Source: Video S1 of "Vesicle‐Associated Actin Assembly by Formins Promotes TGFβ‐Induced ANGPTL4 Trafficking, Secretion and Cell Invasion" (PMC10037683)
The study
The authors use MCF10A human breast epithelial cells stimulated with TGFβ to test whether the formin FMNL2, an actin-assembling protein, and its phosphorylation by protein kinase C play a part in the trafficking and secretion of ANGPTL4, a secreted glycoprotein linked to tumour spread, and in cell invasion.

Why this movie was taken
It is the wildtype condition of the live vesicle-tracking experiments; a companion movie films FMNL2 knockout cells with the same markers. Cells were transfected with ANGPTL4-mCherry (red, ANGPTL4-containing vesicles) and actin-chromobody SNAP (white, endogenous actin) and treated with TGFβ for 24 h before imaging. Single panel, super-resolution structured illumination microscopy (SIM) at 37 °C. The printed clock (m:ss) runs from 0:00 to 1:28 over 200 frames, about 0.44 s per frame if evenly spaced. Scale bar 10 µm. The identification as wildtype rests on the file order and caption number; no genotype is printed in the frames.

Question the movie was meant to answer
How do ANGPTL4-containing vesicles behave over time in TGFβ-treated wildtype cells, and where are they relative to actin?

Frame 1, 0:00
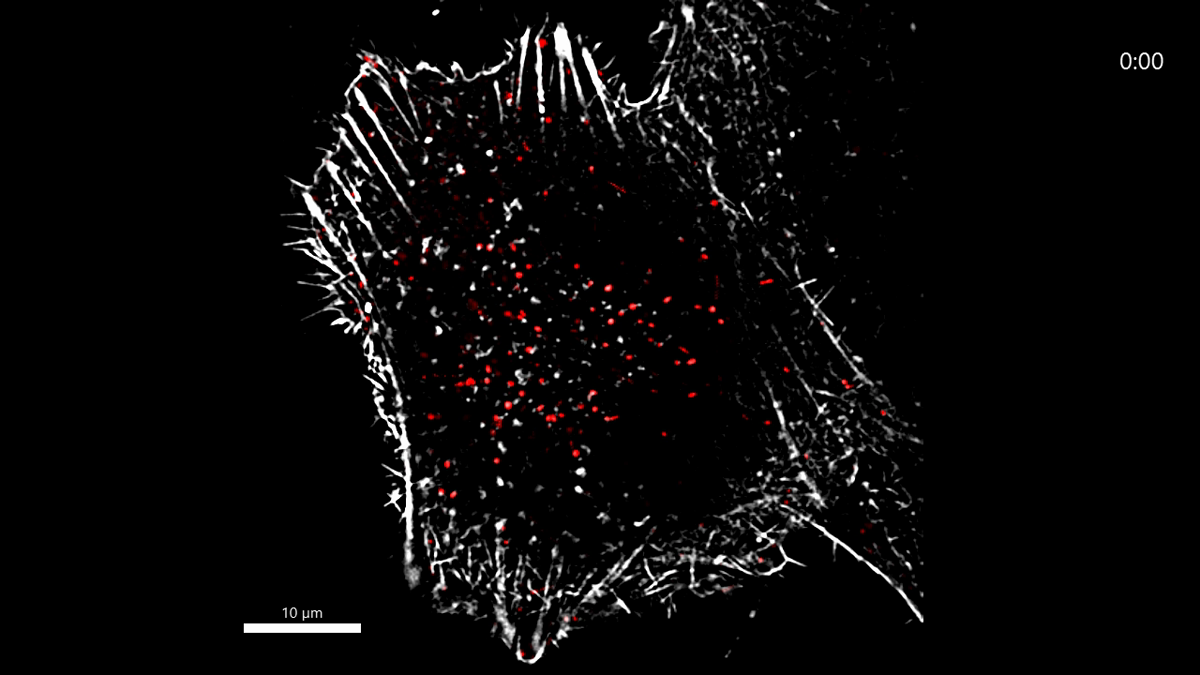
The movie follows a secretory pathway at work in a TGFβ-treated breast epithelial cell. ANGPTL4 is a secreted glycoprotein, so it should be made in the ER, pass through the Golgi and leave in carriers that fuse with the plasma membrane. In other cells, such carriers usually make long runs on microtubules, while actin tethers them, gives short-range propulsion or gates their access to the cortex. FMNL2 could act in those actin steps by building unbranched filaments; elsewhere, loss of FMNL2 and FMNL3 impairs Golgi-to-surface transport (PMC5575334). This wildtype cell sets the baseline for the knockout.

At the start, the cell already holds well over a hundred ANGPTL4-mCherry carriers, so cargo is abundant and packaged. They are densest in the central cytoplasm, while others reach the edges, some lying among the peripheral actin bundles. A few look elongated, either as tubules or because they moved during the SIM exposure.

The actin chromobody shows thick bundles running inward from the free edge, with concave margins between them that suggest tension on anchored points, probably adhesions. Fine filopodia-like spikes, a lateral cable and a basket-like mesh line other borders. The interior holds mainly actin puncta, and these are not scattered independently of the cargo: about three in ten central carriers carry actin signal on them, against roughly one in twenty expected by chance, and others have a punctum against one side. That would suit actin assembled at or tethering the carrier, but one frame cannot separate these, nor show direction of travel or secretion.

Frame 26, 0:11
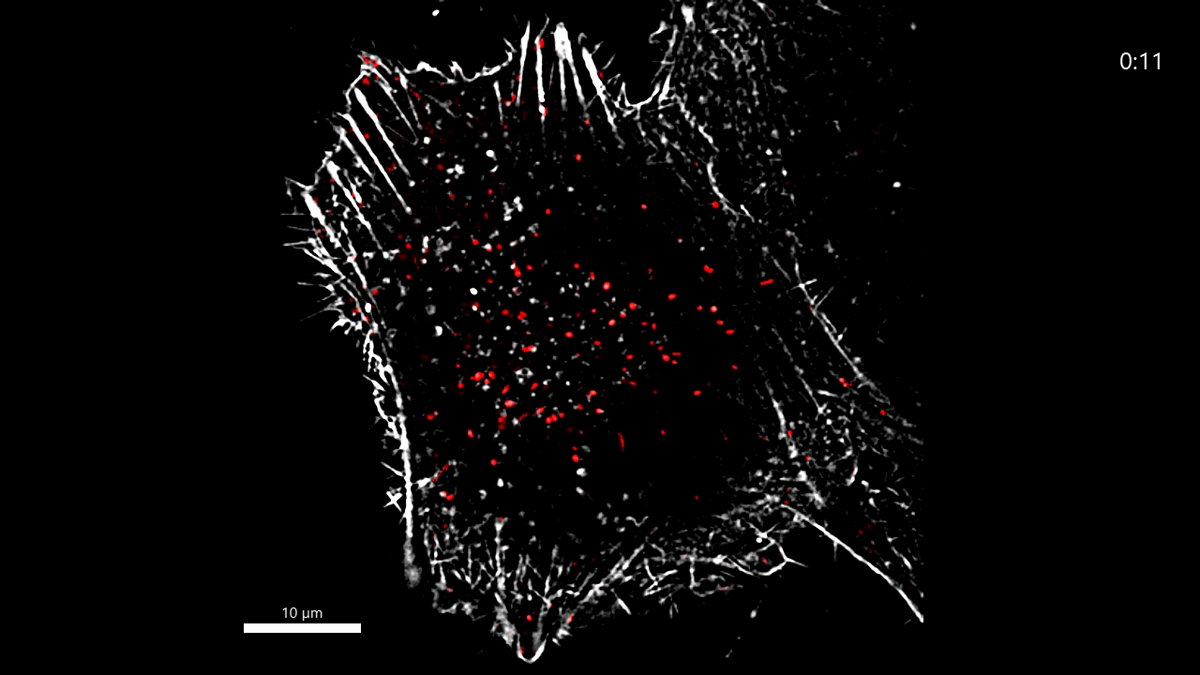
Over these 11 s the carriers behave as a mixed population: most are held in place, shifting only about a quarter of a micrometre, while a few switch to travel. A thin ANGPTL4 streak near the upper interior condenses within about 3 s into one compact carrier roughly 2 µm farther along the same line, so it is a fast run ending in a stop, probably on an unlabelled microtubule. Another carrier sits against a bright actin punctum, leaves it at about 0:02 and moves some 1.3 µm while the punctum stays behind. That looks more like release from a tether than propulsion by actin. At the cloud's lower margin, a third carrier departs after about 0:06 and draws out into a streak below the cloud as it advances about 2 µm.

One elongated carrier by the cable on the far side keeps its shape and place throughout, so its length is real rather than motion blur: a tubule or joined vesicles.

More ANGPTL4 gathers among the bundle ends at the corner of the spiny edge, consistent with delivery there. The peripheral bundles hold while one interior actin patch among the carriers begins to open; no carrier visibly drives an actin tail, and no fusion can be identified.

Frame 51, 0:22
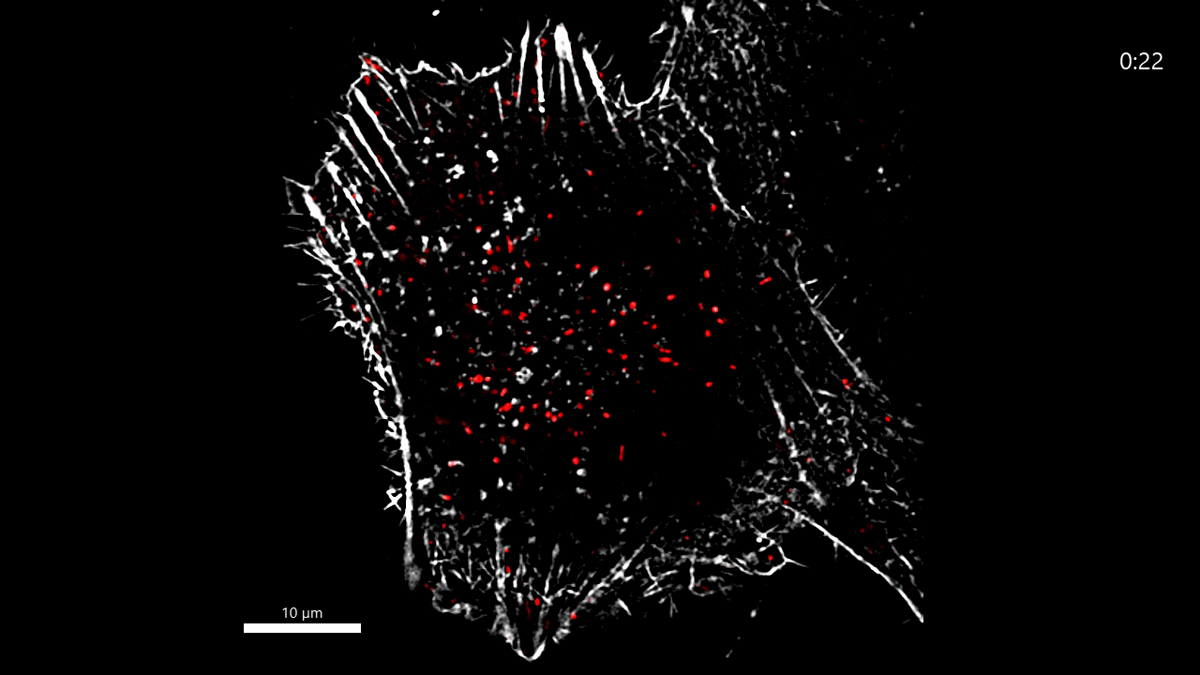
The carriers alternate between pauses and short moves. One above the central cloud shows this best: its ANGPTL4 signal blurs at about 0:13, it has shifted by 0:15, then it creeps for the rest of the interval, covering under 2 µm in all. Such a burst could be a brief motor-driven run ending in a tether, but microtubules and motors are unlabelled. Many carriers on the nearby side of the cloud hardly move, so the cargo pool redistributes little.

The elongated carrier below the cloud persists throughout, straightening and shifting about 1 µm. Because it keeps its length after its run has ended, it is probably a real tubule. In the lower tip, ANGPTL4 held at the apex until about 0:18 is gone by 0:20 while signal rises farther inside. Cargo probably withdrew from the membrane there instead of being delivered, though fusion or focus change could add to the loss.

Peripheral bundles hold steady, but interior actin is less static: some clusters change shape, and a ring about 1.5 µm wide becomes clearer among the carriers. It could surround an unlabelled organelle; ANGPTL4 does not fill it.

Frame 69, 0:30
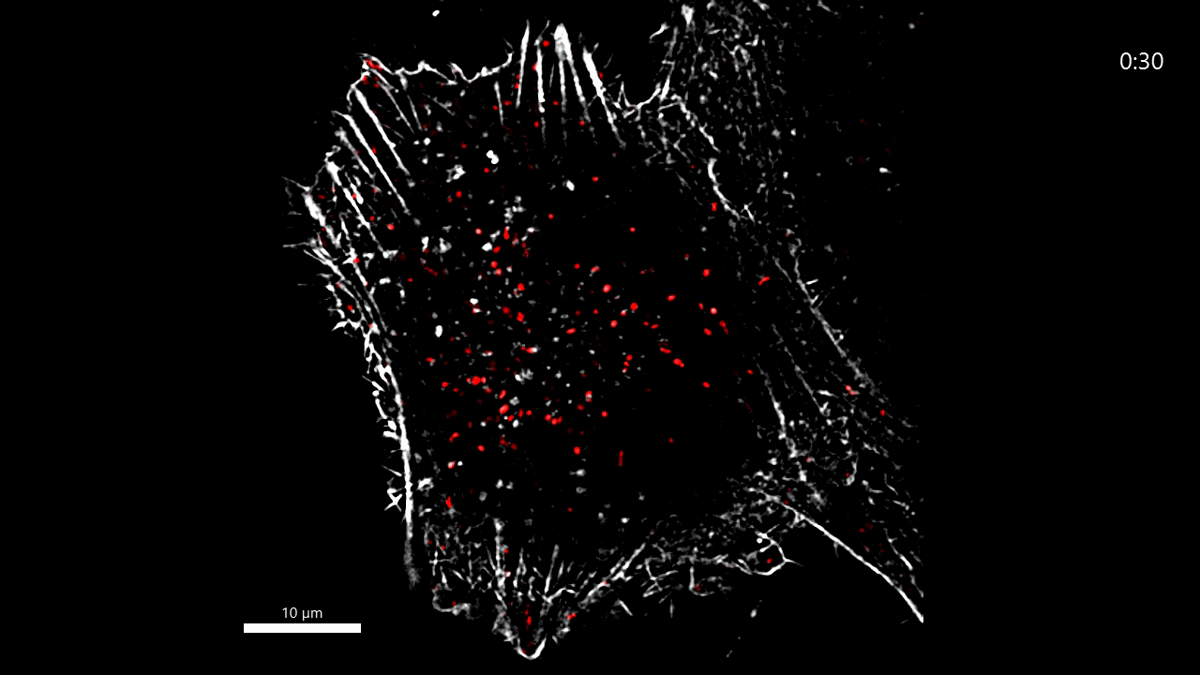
One ANGPTL4 carrier now shows a clear switch from holding to travelling. Below the cloud, it stays put until about 0:26, then moves steadily toward the cell's spiny lateral edge, covering roughly 1.5 µm in 4 s. About 0.4 µm/s fits a slow or interrupted microtubule run or myosin-driven movement; no actin tail accompanies it. Faint ANGPTL4 streaks up to about 2 µm long also come and go inside the cloud, consistent with faster runs, while most bright carriers remain nearly in place. The cell thus seems to release carriers one at a time, with little net shift of the pool.

The elongated carrier below the cloud persists, whereas the one beside the opposite cable briefly looks forked, suggesting a flexing tubule or two touching carriers.

The actin ring loses its outline after about 0:25 as the peripheral bundles persist, so this interior actin is short-lived, probably through turnover, although focus drift could contribute. Fusion remains unidentifiable.

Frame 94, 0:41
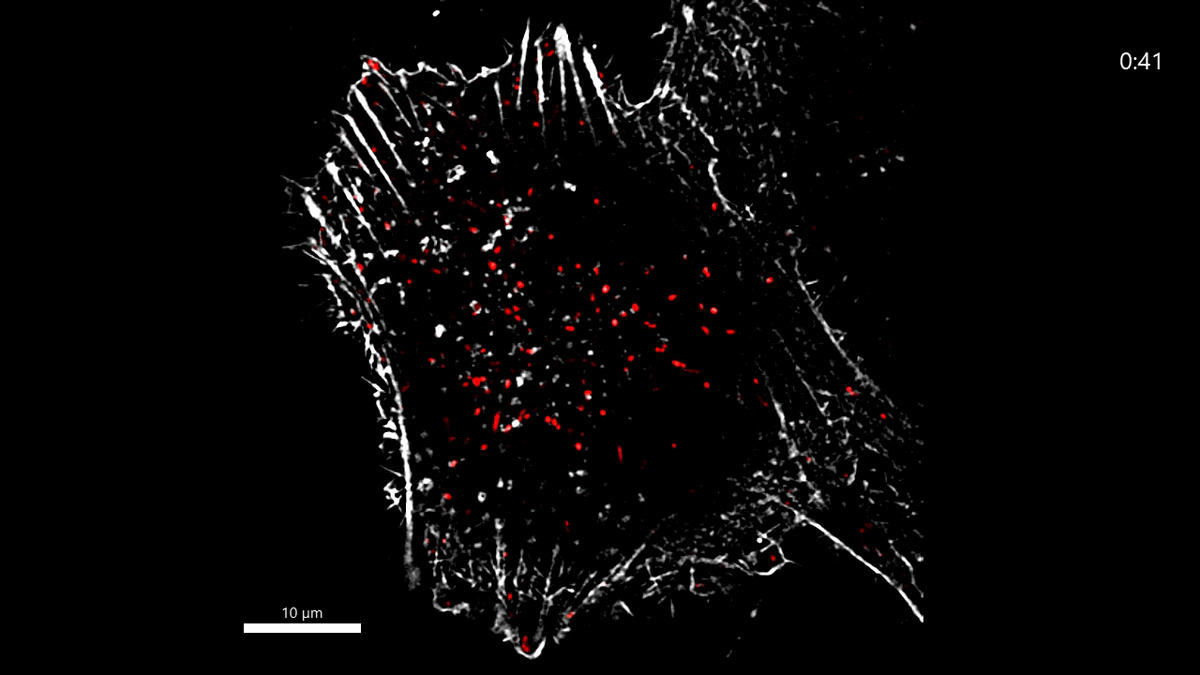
The cell is also moving ANGPTL4 carriers inward, so traffic is two-way and not simply outward delivery. Above the central cloud, one carrier travels nearly 2 µm toward it by about 0:34, then holds. The creeping carrier followed earlier, nearer the upper bundles, moves a similar distance inward over the whole interval (about 0.2 µm/s). The neighbouring actin cluster barely moves, so stage drift or bulk actin flow is unlikely to be carrying it. A third leaves its resting place after about 0:34 and heads for the cloud. These speeds fit interrupted motor transport, perhaps reversals or recycling, but the tracks are unlabelled. At the cloud's lower side, an ANGPTL4 streak of about 2.5 µm at 0:35 is soon gone, consistent with a fast run.

The forked carrier beside the opposite cable becomes compact, as a retracting tubule or separating carriers would. Signal also builds at the apex of the lower tip, which had been almost empty earlier, so cargo probably advances there again. Peripheral bundles persist, while interior actin above the cloud bends into an open crescent rather than a closed ring, with ANGPTL4 lying beside it and not within it.

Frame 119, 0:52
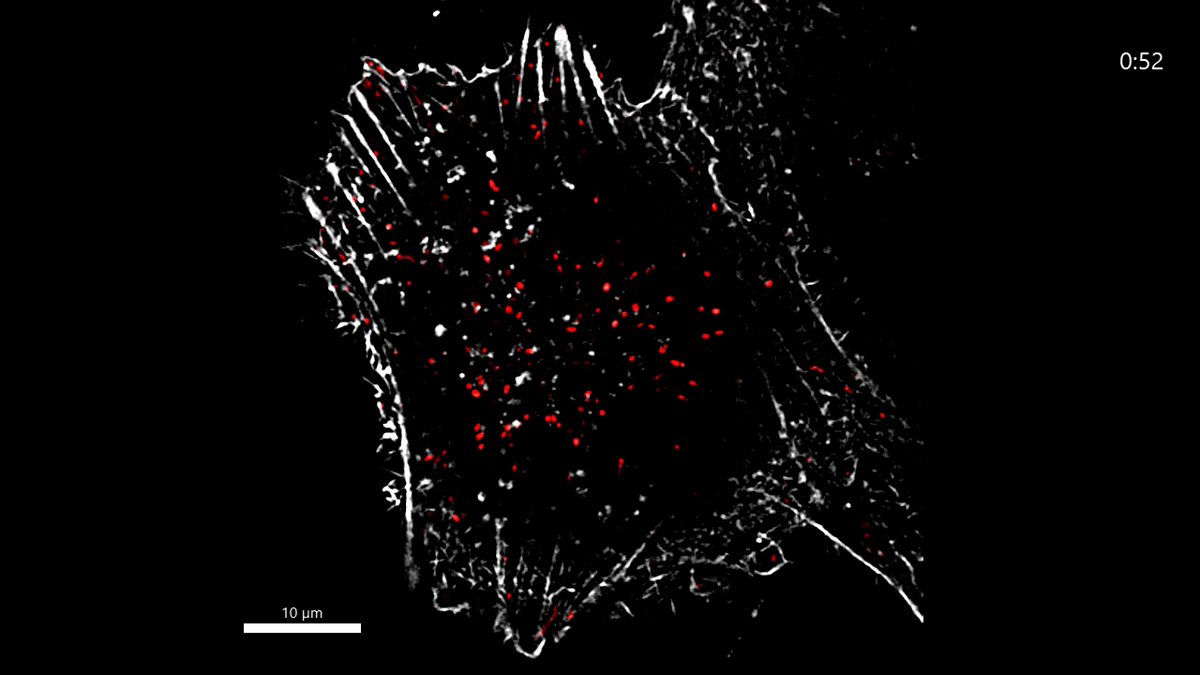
The cell now sends ANGPTL4 carriers outward over several micrometres, the clearest long-range delivery so far. Above the central cloud, one carrier stretches along its path and moves about 4.5 µm toward the upper actin bundles from 0:43 to 0:49 (roughly 0.8 µm/s), then stops at their inner ends beside another carrier. A second, elongated carrier slides out from alongside a chain of interior actin clusters, moves outward about 2 µm by 0:47, then parks. The chain stays where it was, so the carrier leaves the actin and is not carried by it. Fast, directed travel followed by arrest fits a microtubule run handed to a tether, possibly actin at the bundle ends, but neither carrier shows an actin tail and tracks are unlabelled.

Farther down the opposite cable, another compact ANGPTL4 carrier stretches at about 0:48 and divides: one part moves about 2 µm inward and pauses, then streaks on after 0:51, while its partner stays by the cable. This fits joined carriers separating or tubule fission.

In the lower tip, the apical cluster gives way by 0:52 to a streak farther inside. Cargo probably retreats there, so the earlier advance was not lasting; fusion or focus change could also remove apical signal. The peripheral bundles hold throughout.

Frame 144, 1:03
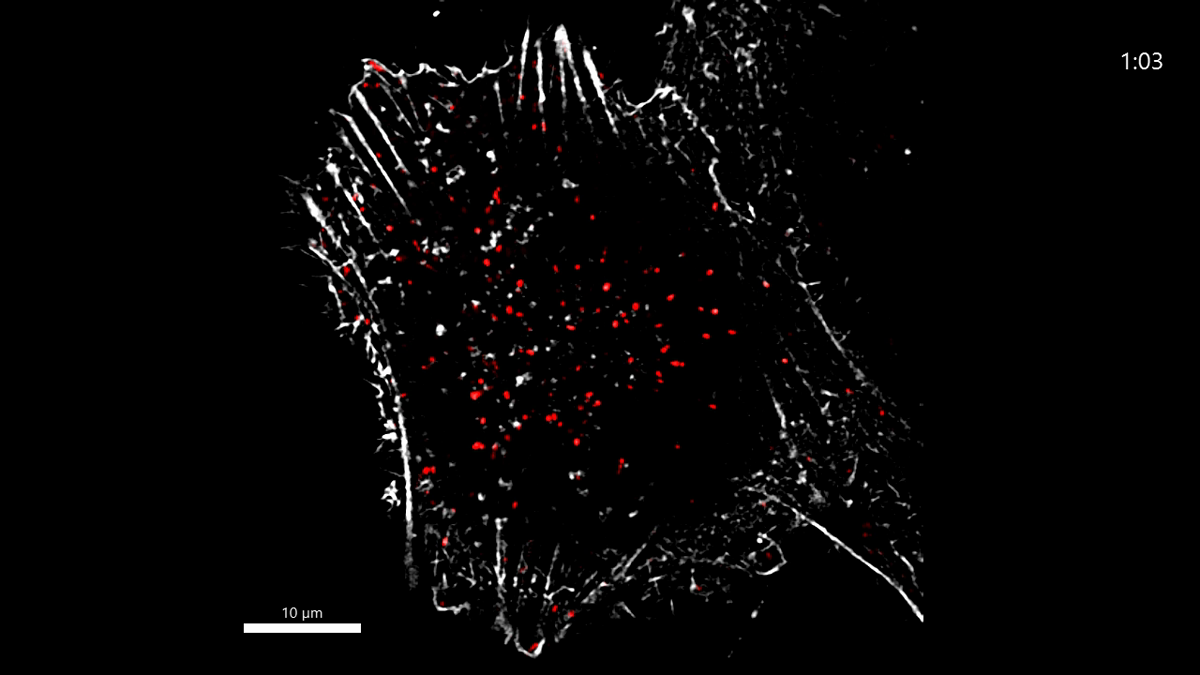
The cell keeps delivering ANGPTL4 carriers in short steps and holding some where they arrive. Near the lower end of the spiny lateral cable, one carrier moves about 2 µm toward the lower margin by about 0:58 (roughly 0.3 to 0.4 µm/s), then stays put. This fits an interrupted motor run ending in capture, though tracks and motors are unlabelled. The carriers delivered earlier to the inner ends of the upper actin bundles also remain there, which supports tethering.

In the lower tip, ANGPTL4 reappears at the apex by about 0:58 and persists to 1:03, so cargo probably shuttles in and out of the tip, unless focus shifts.

Beside the opposite cable, the part that split off completes its run. It travels inward at nearly 1 µm/s, crosses a thin actin fibre and stops by about 0:57, more than 5 µm from the partner that still sits at the cable. The two are now separate carriers with different fates, so division or separation, not stretching, explains the earlier elongated signal. At the cloud's lower lateral side, neighbouring carriers crowd into brighter clusters; SIM cannot show whether they dock or merge. Peripheral actin stays stable, without visible actin tails.

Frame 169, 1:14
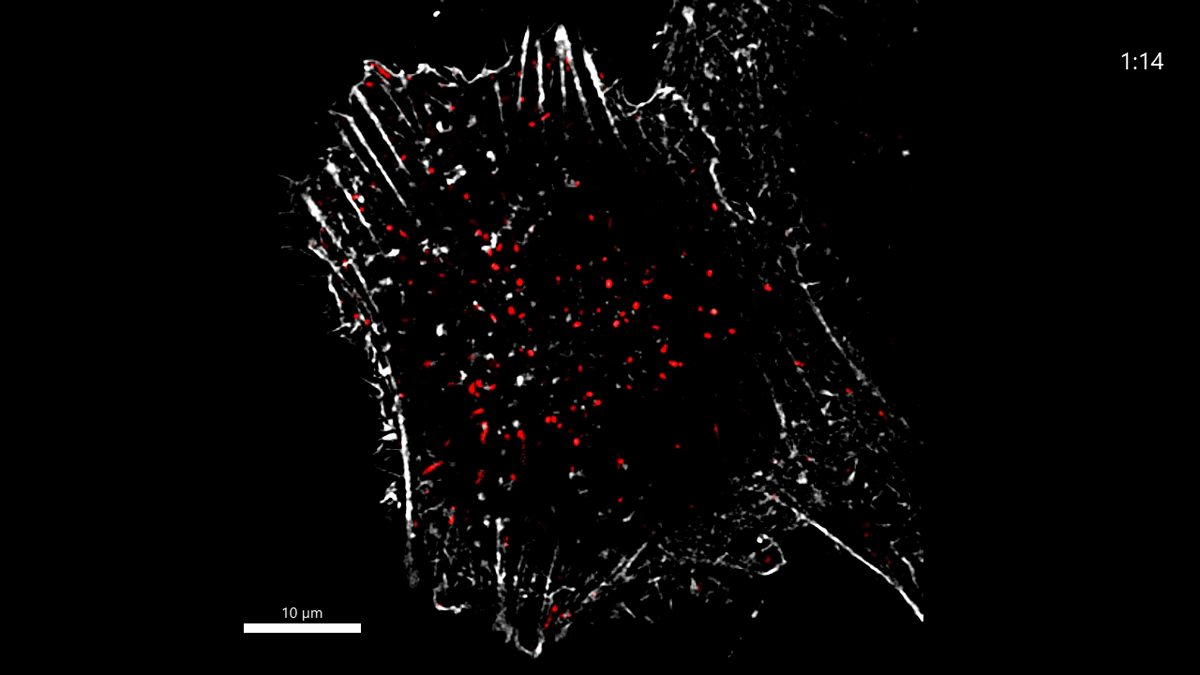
The cell reverses part of its recent delivery, so capture near the edge looks temporary. Close to the lower end of the spiny cable, ANGPTL4 holds until about 1:05, then appears roughly 2 µm farther inward by 1:07 and stays there. If this is the carrier I called captured, it was only paused. In the lower tip, apical signal is lost after about 1:11 as an elongated carrier appears farther inside, again fitting shuttling, though fusion or focus change remains possible.

Above the cloud, an elongated carrier moves inward about 2 µm by 1:11, reaching an actin cluster without a visible tail. The pair at the upper bundle ends stays, one member stretching toward the bundles.

By 1:14 several carriers at the cloud's lower lateral side become streaks, one nearly 2 µm long. Their differing orientations argue against drift and fit near-simultaneous runs or tubulation, probably on unlabelled microtubules. Peripheral actin persists, so this burst needs no visible rebuilding of the bundles.

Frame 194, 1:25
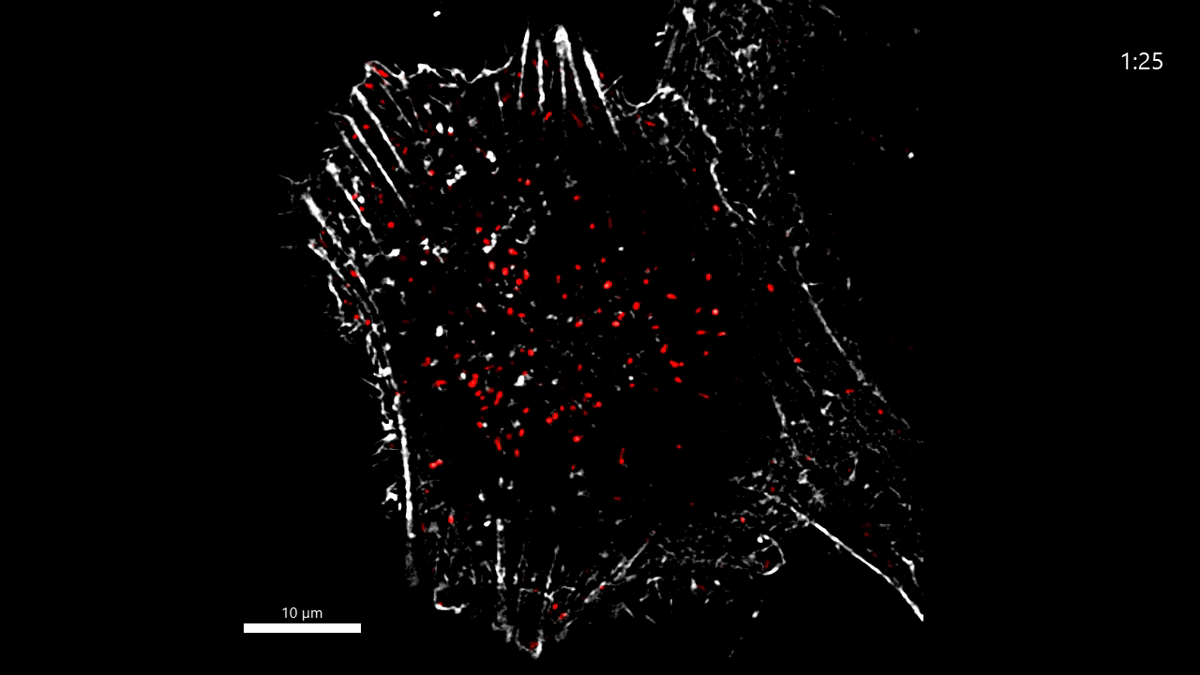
The cell again sends ANGPTL4 carriers both ways. One carrier crosses the sparse cytoplasm beyond the central cloud to the actin mesh at the lower margin, about 8 µm in 11 s. Its speed changes with its surroundings: it streaks across the sparse part at up to about 1.6 µm/s, then condenses at 1:18 on meeting the mesh and creeps on through it at about 0.4 µm/s. The fast leg matches kinesin-driven secretory vesicles in HeLa cells (1.2 to 1.7 µm/s, PMC7710357); the slow leg could be crowding, tethering or a handover to actin.

From the inner ends of the upper bundles, one of the pair I took as tethered leaves at about 1:18. It streaks inward nearly 5 µm by 1:24, pausing once and almost retracing the outward path, while its partner stays. Capture there is therefore reversible, and both directions probably use the same track.

Near the spiny cable, a streak nearly 3 µm long at 1:18 precedes a carrier closer to the cable by 1:20; ANGPTL4 then lies about 2 µm inward by 1:25, as expected if that carrier reversed. Most lower-lateral streaks have become compact, favouring transient runs or tubulation over lasting tubules.

ANGPTL4 returns to the tip's apex, supporting shuttling. Peripheral actin persists without visible tails, and fusion remains unresolved.

